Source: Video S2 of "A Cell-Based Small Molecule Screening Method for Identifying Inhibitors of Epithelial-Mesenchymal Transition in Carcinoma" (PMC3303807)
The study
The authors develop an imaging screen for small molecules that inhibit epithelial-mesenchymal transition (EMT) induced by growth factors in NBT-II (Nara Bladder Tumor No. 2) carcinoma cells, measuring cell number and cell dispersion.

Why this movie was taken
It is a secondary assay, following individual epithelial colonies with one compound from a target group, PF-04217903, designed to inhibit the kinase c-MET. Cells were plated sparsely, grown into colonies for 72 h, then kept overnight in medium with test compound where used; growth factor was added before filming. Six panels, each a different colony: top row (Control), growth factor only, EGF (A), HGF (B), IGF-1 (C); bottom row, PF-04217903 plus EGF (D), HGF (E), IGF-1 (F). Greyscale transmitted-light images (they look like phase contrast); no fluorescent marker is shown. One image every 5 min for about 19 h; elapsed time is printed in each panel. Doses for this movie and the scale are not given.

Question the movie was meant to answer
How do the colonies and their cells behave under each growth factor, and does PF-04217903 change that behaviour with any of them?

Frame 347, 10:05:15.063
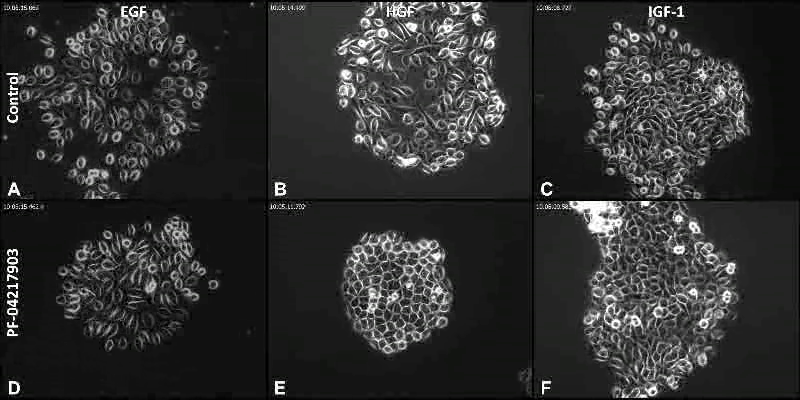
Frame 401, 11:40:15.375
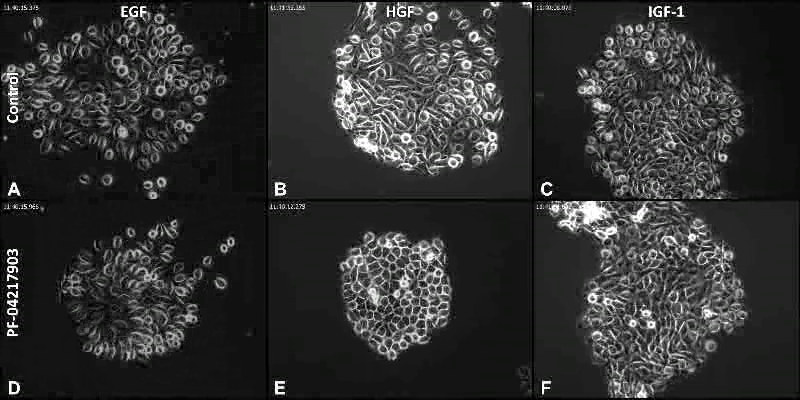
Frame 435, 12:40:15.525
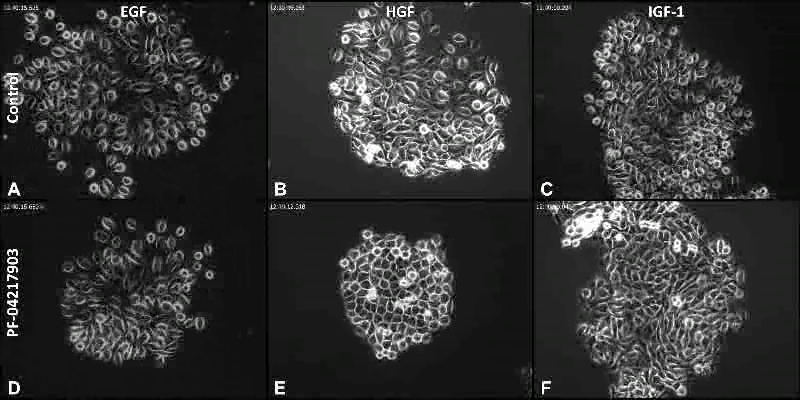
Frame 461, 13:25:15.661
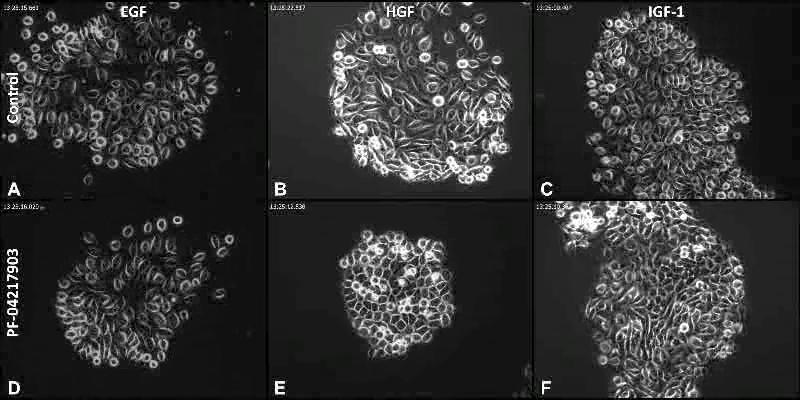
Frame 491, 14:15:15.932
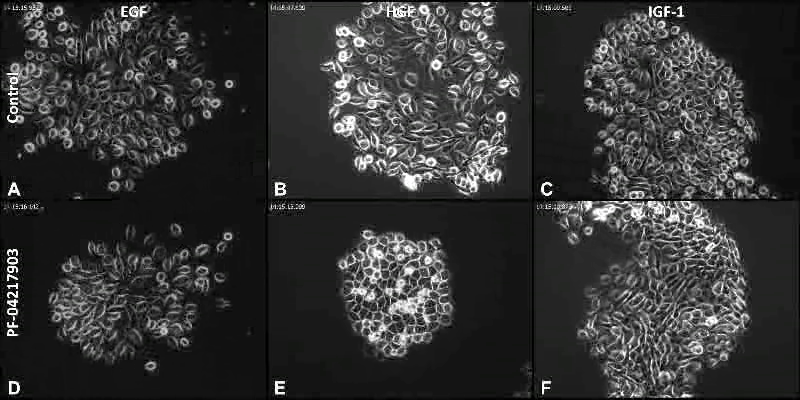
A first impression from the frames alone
HGF cells shift density around the colony repeatedly: crowded at the top, then a ring, then crowded at the bottom, a ring again, then loaded on the left. Seen: cells crowd at the top with a sparse lower half (about frame 316), form a ring (335-353), crowd along the lower rim with a sparse top (391-435), form a ring again (465-491), bundle at the lower right (502-527), then line the left and lower rim while the right thins (576-619). This is not simple radial breathing: the dense side changes each time, on a scale of a few hours. Inference: persistent crawlers with short-lived contacts may produce a slow collective density mode, either sloshing or relay-like, instead of diffusive scattering. Steady EMT-type dispersal would not predict repeated return of the interior. Too few cycles are shown to claim a true period.

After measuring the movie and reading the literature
Cells in one colony stream up, then back
In one of four HGF-treated bladder-cancer colonies, cells streamed together up the picture for about two hours and then down for almost three, while the number of cells on each side changed no more than chance would give.

Two things went against the finding and come first. The density swings are not larger than chance by cell count, and the strong flow was found in only 1 of 4 HGF-only colonies.

The first reader saw one colony load with cells at the top, round the rim, at the bottom, round the rim again and on the left, and proposed slow sloshing. I separated brightness, cell number and motion.

Brightness follows the reader's account. Cell number mostly does not. Detected cells are not top-loaded at frame 317, are bottom-loaded at 411-435, and are near even afterwards. The count varies no more than random points or independent walkers would, and the rings, though visible by eye, are inside the random envelope. The detector undercounts packed bright areas, so some crowding may be missed. By the reader's own refutation rule the density claim fails in the main.

The motion survives better. Cells stream up from 7 to 9 h and down from 10 to 12.5 h, then weakly up until 15.5 h, then without direction. In the downward phase 84% of 230 track fragments go down; in the last upward phase only 61% go up. This mean flow is about six times that of independent walkers, and inhibitor-stopped colonies show almost none. Drift is a poor account, as upper rows travel several times further than bottom rows while the edges do not follow.

How special is it? Its flow is the largest of 20 panels. But all four HGF colonies exceed the independent-walker level, weak reversals are counted as often or more in several other panels, and one IGF-1 colony has equal median alignment. What stands out is the strength of one reversal, not a rhythm.

The cause is untested. A bright mass of cells lies at the top edge of the field as the upward stream ends, and detected cell number then rises by about a fifth. Collision or exchange with unseen cells may have triggered the reversal; other HGF colonies also cross field edges without it. My reading, that touching motile cells aligned briefly into a stream, is inference.

The paper text that I read describes none of this. Coordinated HGF-driven motion and correlated flow in dense sheets appear in titles and openings, but I opened no paper on them. The supplements were not opened and no calls remain. This is a modest lead from one colony, to be tested by imaging whole colonies with the nuclear marker.

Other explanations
1. Independent walkers (0.1 as the whole account). For: count dipole is no larger than random placement or walkers. Against: mean flow is about 6 times the walker value. It is sufficient for the density, not for the flow. 
2. Stage drift or jitter (0.05). For: frame jitter, 0.27 px here and up to 0.78 in other panels. Against: non-uniform displacement and still edges. 
3. Exchange or collision with a cell mass above the field, as trigger (0.4, not exclusive). For: bright mass at the top edge near frames 303-323; detected cells 124.8 to 148.6 between 317 and 391, then 137 at 435; flow strongest in upper rows; main C, next in flow, also crosses a field edge. Against: cannot be seen; other HGF colonies also cross field edges without such flow; growth and detector bias also change counts. 
4. Brightness (rounding, flattening) read as density, for the top- and left-loaded states (0.5): brightness and count disagree there.

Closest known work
No literature paper other than the source was opened; my attempt to read PMC3435317 was refused for lack of calls. The following were seen as titles and openings only. 
PMC3435317, HGF/SF-induced coordinated motility: same growth factor and coordinated motion; wound healing, no reversal in the opening. 
PMC5379206, HGF in expanding MDCK islands: less tortuous paths, like free expansion; here flow goes back and forth. 
PMC7075903, dense active matter model: uncoordinated persistent motility plus sheet elasticity gives long-range correlated motion; different cells. 
PMC13743076, oscillatory migration of keratinocytes with EMT dynamics: cells pass through membrane pores. 
PMC9943890, rotation of freely expanding T84 colonies: coherent motion, rotation. 
From memory, untested: back-and-forth modes in confined epithelial sheets are known. What is left as possibly new: one strong flow reversal in one NBT-II colony under HGF. Seven searches found no such report, which is weak evidence of absence.

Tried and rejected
Dense optical flow and a first density run returned no output; replaced by block matching and a coarser mask. Smoothed density maps did not show top loading at 317. Dipole autocorrelation gave no convincing period. Bottom-edge tracking after 10 h is capped and unusable. Reversal counting did not separate this colony from others. Reading PMC3435317 was refused (calls exhausted).

